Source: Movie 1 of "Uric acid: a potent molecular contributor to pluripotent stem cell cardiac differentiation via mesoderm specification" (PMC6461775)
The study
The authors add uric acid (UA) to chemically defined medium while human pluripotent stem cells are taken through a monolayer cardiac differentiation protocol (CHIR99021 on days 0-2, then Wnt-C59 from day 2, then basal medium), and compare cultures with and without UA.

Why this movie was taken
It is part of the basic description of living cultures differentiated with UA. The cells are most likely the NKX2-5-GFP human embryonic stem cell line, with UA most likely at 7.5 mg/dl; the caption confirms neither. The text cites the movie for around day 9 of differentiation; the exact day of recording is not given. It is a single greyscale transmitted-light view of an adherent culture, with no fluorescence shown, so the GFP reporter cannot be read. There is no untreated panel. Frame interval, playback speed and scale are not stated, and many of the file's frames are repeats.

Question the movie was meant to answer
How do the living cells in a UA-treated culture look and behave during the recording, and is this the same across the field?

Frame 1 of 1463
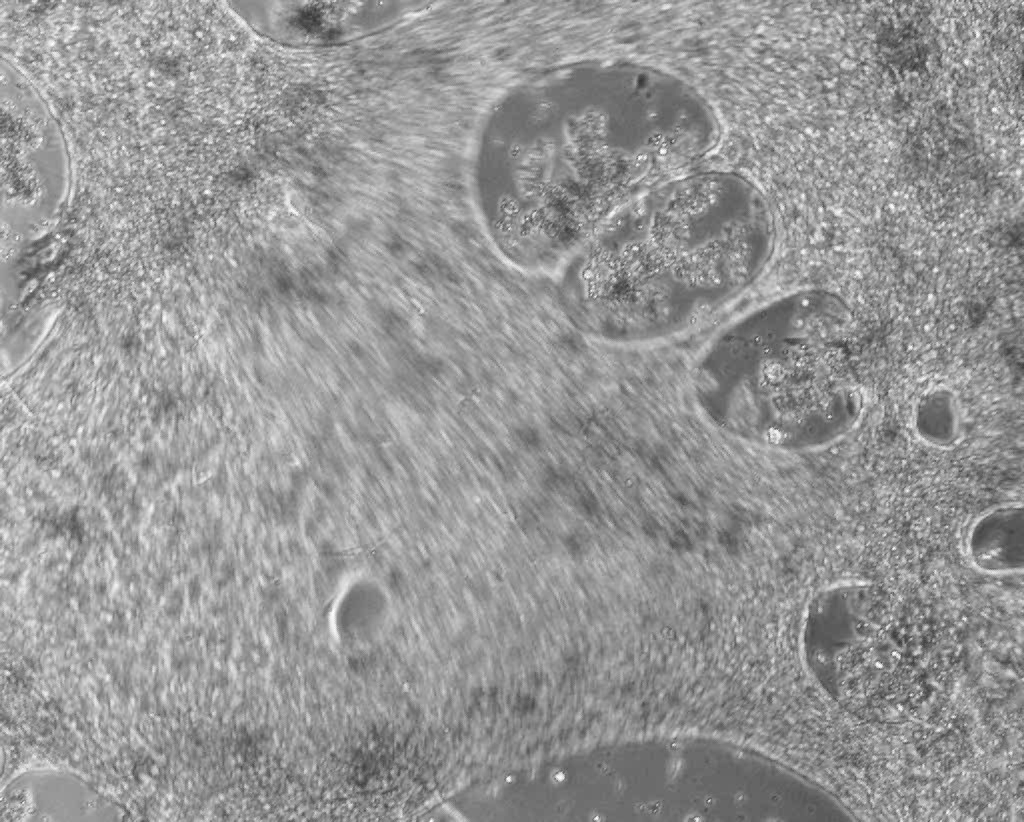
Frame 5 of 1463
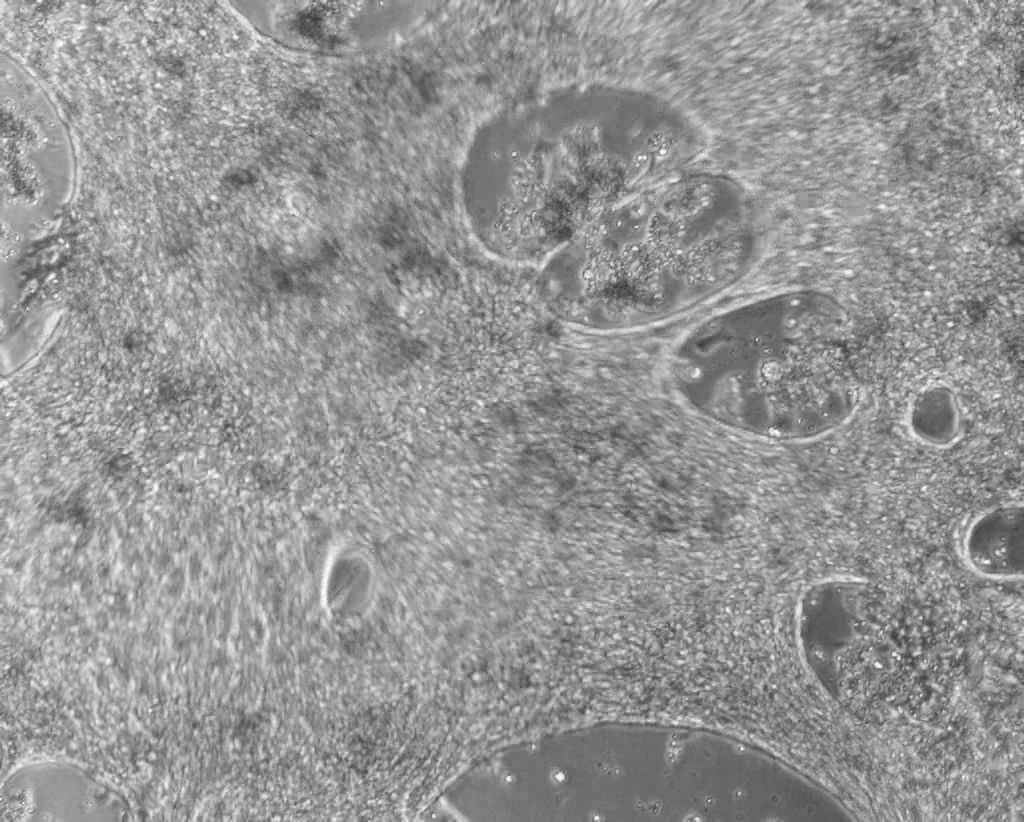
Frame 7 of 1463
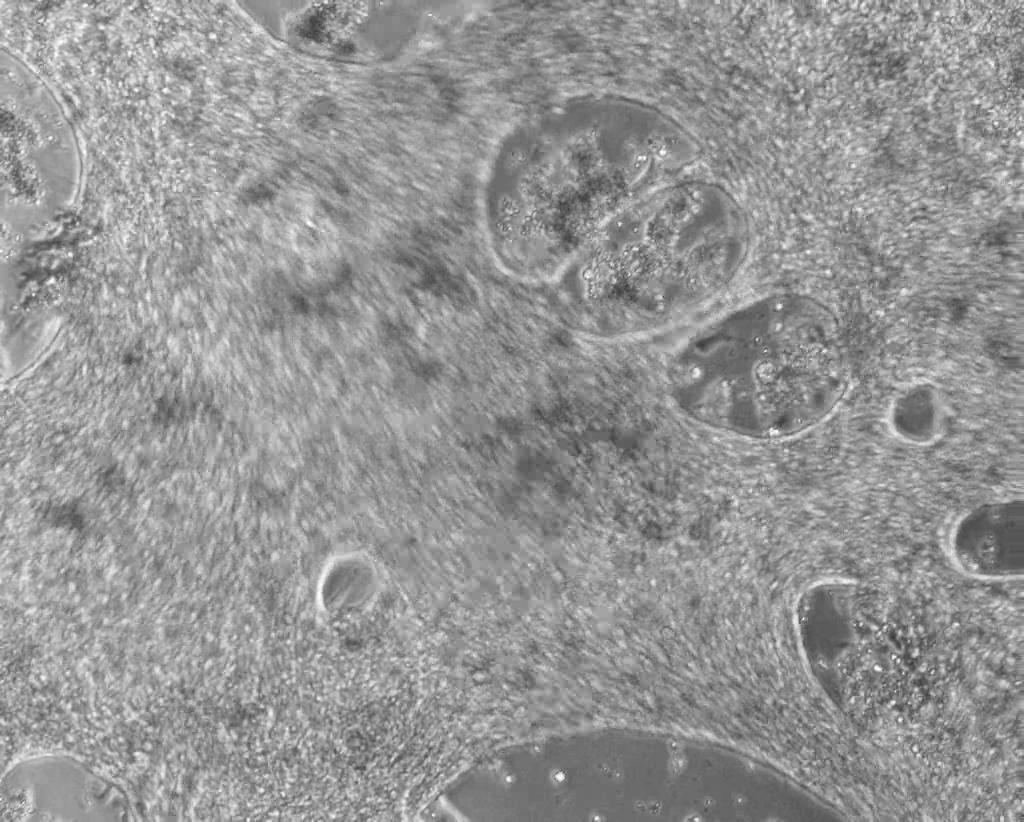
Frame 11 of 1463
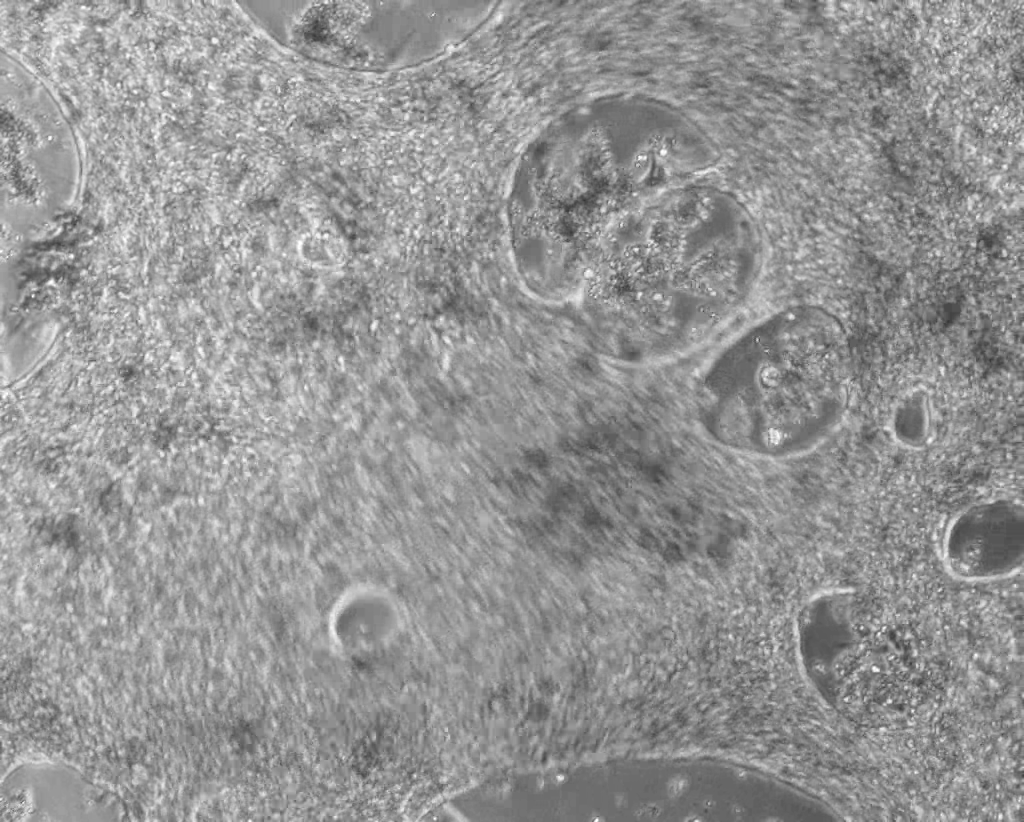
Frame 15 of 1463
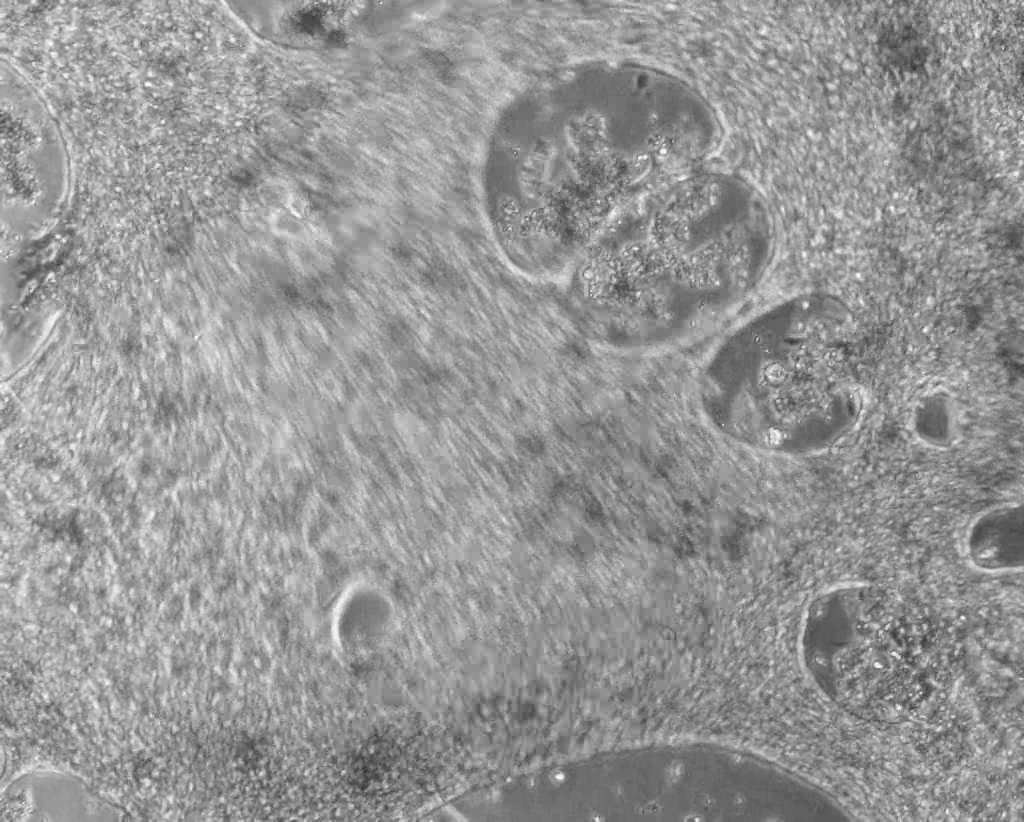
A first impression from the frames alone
The contraction wave takes almost a full beat to cross the sheet, so the tissue never rests as a whole: possible re-entry or very slow conduction. Upper-left tissue shortens first, the centre follows as the upper left lets go, and the right and bottom periphery shortens last, just as the upper left starts again (frames 1-15). The same order recurs up to frame 633. A sheet paced from one focus with fast conduction should contract nearly together and then pause. A lag of about nine-tenths of a beat is what a circulating wave partly outside the view could give. Slow conduction from an outside pacemaker, or delayed mechanical dragging, also remains possible. Established: self-sustained re-entry occurs in cardiac monolayers. Its presence here is inference, because voltage is not shown and only about five distinct images cover each beat.

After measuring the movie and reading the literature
A slow beating wave spreads from one corner
In one sheet of heart cells, tissue shortening spread from the upper left to the right edge in 97 of 97 measured beats, taking about four-fifths of a beat, so the sheet as a whole slows but does not fully rest; no circulating wave is visible.

What causes the wave is untested: the movie has no voltage or calcium signal, no scale, no frame rate, and shows only part of one well. What follows concerns movement in one culture.

The movement itself is clear. In 97 of 97 measured beats, shortening passed from the upper left through the centre to the right edge. It takes about 0.78-0.8 of a beat, whether frames are sorted by beat phase or timed simply by frame number in two steady stretches. Both halves agree. A sheet contracting all at once would need one motion component in a simple elastic simulation; the movie has two of similar size, as a travelling wave does.

Several measurements narrow the claim. The bottom follows the order in only 79 of 97 beats, with scattered delay. Tissue with a clear active dip spans only about half to 0.6 of a beat, and the right margin is partly stretched and may recoil passively. The nine-tenths figure is therefore a high estimate of activation delay. On rest, the evidence is mixed. Phase sorting suggested a drop to 37% of mean speed, but the stricter clock gave about 51%, and in one of ten blocks the slowest moment lay elsewhere. The sheet slows between waves but does not clearly stop, so the first reader is broadly right on that point.

Re-entry is not shown. The fronts curve outward from the upper-left edge. Phase does not wind round any hole tested or the whole view, although the same test detects a synthetic spiral. This favours a source at or beyond the edge, probably a pacemaker in slowly conducting tissue. But a radial fit is hardly better than a plane, and the earliest site touches a hole and the border, so the source is not located. A circuit outside the view remains possible.

Slow conduction in young hESC cardiomyocytes is published, as are beat rates up to 122 per minute in net-shaped cultures. The nearest paper maps slow single-site waves and induced rotors in hESC sheets. Contraction order can also depart from electrical order. The source paper reports beating around day 9 but plots no propagation in the figures and legends examined. With no control movie, nothing here can be attributed to uric acid.

Overall: a solid description of a slow contraction wave, new only as an instance. Whole-well calcium or voltage mapping would settle the source.

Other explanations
1. Re-entry circuit outside the view, about 22%. For: lag 0.8 cycle, source at field edge, no real rest. Against: no winding in view, outward fronts. An off-view spiral arm could look the same; not excluded. Rhythm steadiness is unusable because apparent rate shifts between about 4.65 and 5.27 kept frames per beat, cause unknown.
2. Lag made only by mechanical dragging, with near-simultaneous activation, about 5%. Against: two motion components versus one in the synchronous simulation, which is one-dimensional and elastic only; tissue without viscous lag was the only case simulated. Dragging probably contributes at right and bottom.
3. Aliased or reversed order, about 3%. Against: frame-to-frame step about 0.20 cycle, shortening somewhat faster than lengthening (median ratio 1.3, but 10th percentile 0.76). An alias would need about four times the beat rate. Not formally excluded without frame interval.
4. Tracking or compression artefact: rejected by half-to-half agreement and hole outlines moving by eye.

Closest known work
Nearest: PMC5509676 (opened). NKX2-5-GFP hESC atrial sheets with slow single-site waves (5.4 cm/s) and stable rotors (3.0 cm/s) after rapid pacing. Same: slow waves from one site. Differs: optical mapping, replated day-20 cells.
PMC5339708 (opened): conduction in hESC monolayers rises 35 to 120 mm/s from day 18 to 28; pacemaker position inferred from front curvature. Differs: electrodes, later age.
PMC7511828 (opened): motion vectors with field potentials in hiPSC sheets; contraction order need not match electrical order and the centre may be passively stretched. Limits this reading.
PMC4452796 (opened): mostly focal origin, some spontaneous re-entry, rat monolayers, calcium.
PMC6004038 (opened): spontaneous re-entry in slow HL1-6 cultures, about 41 mm/s.
PMC7070090 (opened, passages): spontaneous circulating waves in hiPSC tissue rings.
PMC5940117 (opened, passages): net-shaped hPSC cardiomyocytes beat up to 122 per min.
Left as new: only this instance, a label-free map of a contraction wave taking about 0.8 of a beat to cross one early UA culture.

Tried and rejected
My earlier draft's 'nearly stops': withdrawn after the frame-number clock gave about half of mean speed. Peak shortening as timing: shifted late by plateau and recoil. Re-entry round a visible hole: winding zero, positive control passed. Rate steadiness as a discriminator: unusable. Looped or duplicated kept frames: none found. Absolute conduction speed: not given. Per-beat order at the bottom tile: not reliable.

